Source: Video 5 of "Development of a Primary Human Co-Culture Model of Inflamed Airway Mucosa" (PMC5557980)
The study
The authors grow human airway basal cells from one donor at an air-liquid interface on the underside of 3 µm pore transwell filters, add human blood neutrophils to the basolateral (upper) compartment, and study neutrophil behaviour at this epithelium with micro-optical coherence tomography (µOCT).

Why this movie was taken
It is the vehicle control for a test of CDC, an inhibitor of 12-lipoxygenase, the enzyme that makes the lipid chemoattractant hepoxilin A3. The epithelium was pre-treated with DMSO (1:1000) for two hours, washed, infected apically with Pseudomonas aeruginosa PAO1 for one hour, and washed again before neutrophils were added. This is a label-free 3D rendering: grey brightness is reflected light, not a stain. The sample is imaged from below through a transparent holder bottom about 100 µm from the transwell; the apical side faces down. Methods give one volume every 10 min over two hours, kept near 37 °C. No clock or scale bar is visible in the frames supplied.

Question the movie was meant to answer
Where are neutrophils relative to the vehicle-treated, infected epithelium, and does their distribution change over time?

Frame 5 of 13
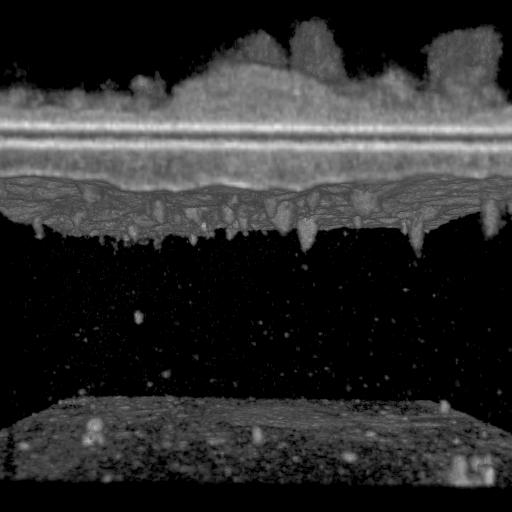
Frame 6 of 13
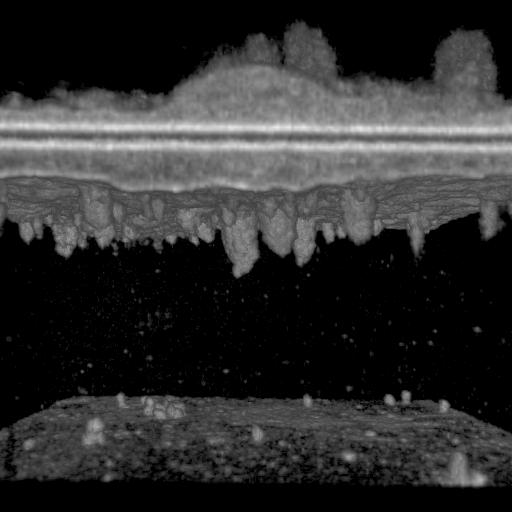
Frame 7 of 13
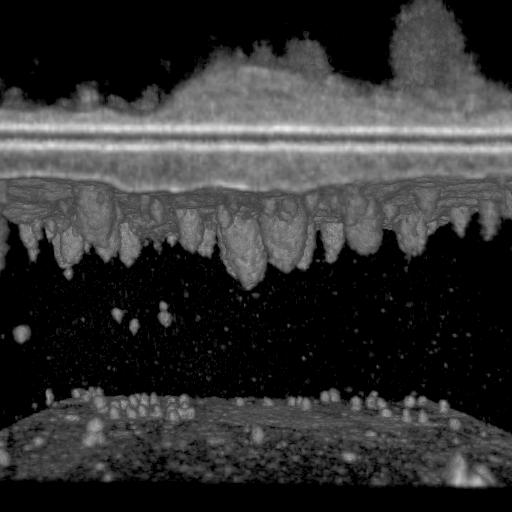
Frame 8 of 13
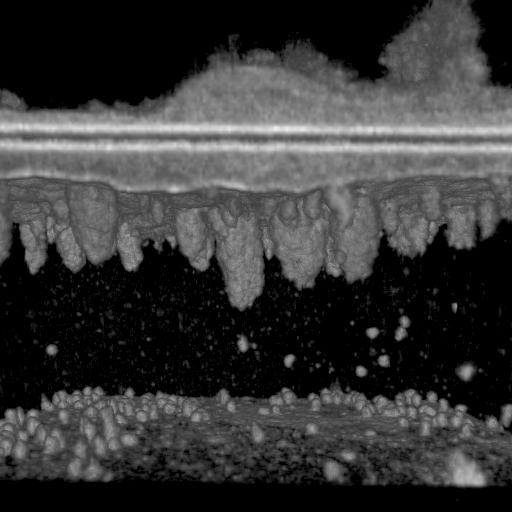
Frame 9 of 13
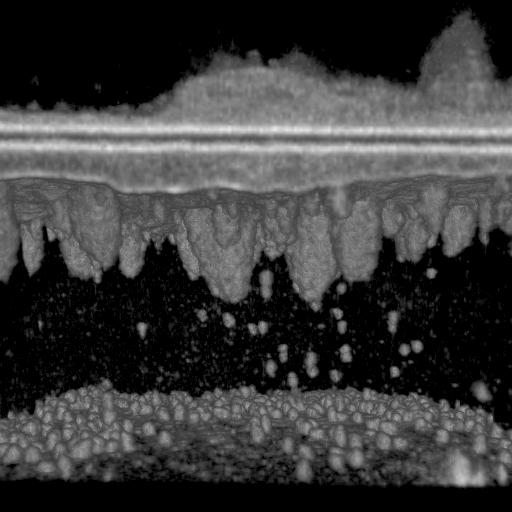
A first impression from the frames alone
Neutrophil exit sites seem set early and stay fixed: a faint bump becomes the broadest cluster in its area and keeps its place through growth and shrinkage. Seen: at the site of the later broad cluster the epithelium shows nothing obvious in frame 3, a low bump in frame 5 and a fast-growing cluster in frames 6-8. The cluster holds the same position to frame 13. Touching neighbours keep visible borders and mostly do not fuse into one mass. Known: neutrophils tend to reuse permissive crossing points, and swarms driven by leukotriene B4 often coalesce. Inference: local portals (loosened junctions, a particular cell type, bacterial microcolonies or favourable filter pores) probably feed each cluster separately more than free apical swarming does. Mucus anchors could also fix the positions.

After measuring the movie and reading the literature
Some neutrophil exit clusters stay put, others rearrange
White blood cells crossing a cultured airway lining pile up in clumps on the far side; some clumps keep their position for over an hour, but others shift, split or vanish, so the final pattern is not fixed from the start.

The decisive tests cannot be run here: no cell can be followed through the layer, there is no second wave of cells, and nothing is stained. The one upstream check possible, whether heaps on the entry side sit above the exit columns, came out negative in 2 of 2 cross-sections. What can be judged is whether clumps of emerged neutrophils keep their places.

One clump in the main movie, at x~95, behaves as the first reader described. The surface is bare in frame 3, carries a low bump in frame 5 and a cluster in frame 6. Its base then stays at 94-98 px to frame 13 while it grows and shrinks.

As a rule for the whole field this fails. Only 3 of 6 peaks in frame 6 have a frame-13 peak within 10 px, against about 1.7 expected by chance. The tallest tip slides from 249 to 215 between frames 7 and 11, right-hand peaks regroup, and one disappears. The lower outline at frame 6 does not predict frame 13 (r 0.07), whereas frame 9 does (r 0.76). Bands at four depths give a weak link from frame 6, significant in two, and none from frame 5. The layout settles around frames 8-9. Some sliding or merging may be overlap in the projection.

The paper's cross-sections avoid that problem. There, 3 of 4 large masses hold their centre: both in the PAO1 movie and one of two in the fMLP movie, where the other splits. The 3D fMLP movie mixes stable and lost clusters, and there the early outline does predict the late one (r 0.46). The CDC movie has too few clusters to judge.

Focal crossing, with early cells marking a path and later ones following and sticking, is the best account, at about 60%. It is inferred. Cells that crossed more widely, gathered early and stuck would look much the same, and only a sample of frames was inspected for surface crawling. Bacterial microcolonies are not necessary, since fMLP gives stable clusters too; junctions, pores, cell types and mucus remain untested.

The source paper describes aggregates and shows them in Figs 2, 3 and 4, but does not analyse site position in the passages read. The same group's gut-epithelium paper already says neutrophils seem to follow each other once the barrier is breached at distinct areas. What remains is a modest addition: measured persistence, and its exceptions, in airway epithelium. Early protrusions preceded a column in 2 of 4 cases, too few to build on.

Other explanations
(1) Adhesion only: cells cross more widely, gather early and then stay stuck; about 22%. For: clusters adhere, and fixed position alone does not show where cells crossed. Against: tissue thickening beneath the columns. I looked at only a sample of frames, so surface crawling is not excluded. (2) Apical swarming gathers the cells; about 10%. For: regrouping in frames 7-9. Against: 3 of 4 large 2D masses hold still. Untested chemically here. (3) Projection or rendering overlap; about 3% as the whole explanation, but it may produce part of the apparent shifts and merging. It cannot explain the 2D columns. (4) Pre-set portals, pores, cell types or mucus anchors; about 5%, untestable here. Bacterial microcolonies are not necessary for stable clusters, since fMLP movies show them too, but may still matter after PAO1.

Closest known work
Nearest: PMC5377939 (opened, passages), same group, µOCT, T84 gut epithelium with fMLP: neutrophils cross in 'several large groups', 'seemingly to follow each other once the barrier is breached at the distinct areas', stay adherent, and form 'discrete clusters' at heterogeneously distributed 'migration sites'. Same phenomenon and reading. What is left as new: measured position over time in airway epithelium, and that some sites hold while others rearrange. PMC7406857 (opened, passages): large adherent clusters on RSV-infected airway; authors suggest cells 'coordinate or localise their migration'; no site tracking in the passages. PMC10407253 (opened, passages): second-wave neutrophils cross near first-wave cells, but in endothelium. PMC8437435 and PMC9827561: search abstracts only, endothelial hotspots.

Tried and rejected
Basolateral heaps predict apical columns: not supported in 2 of 2 slices. Frame 5 pattern predicts frame 13 in the main movie: not supported in any of 4 bands. Microcolonies as a necessary cause: not supported, since fMLP movies show stable clusters. Drift as the cause of the shifts: too small in the upper bands. Video 6 as a negative control for site fixity: unusable, too few clusters.

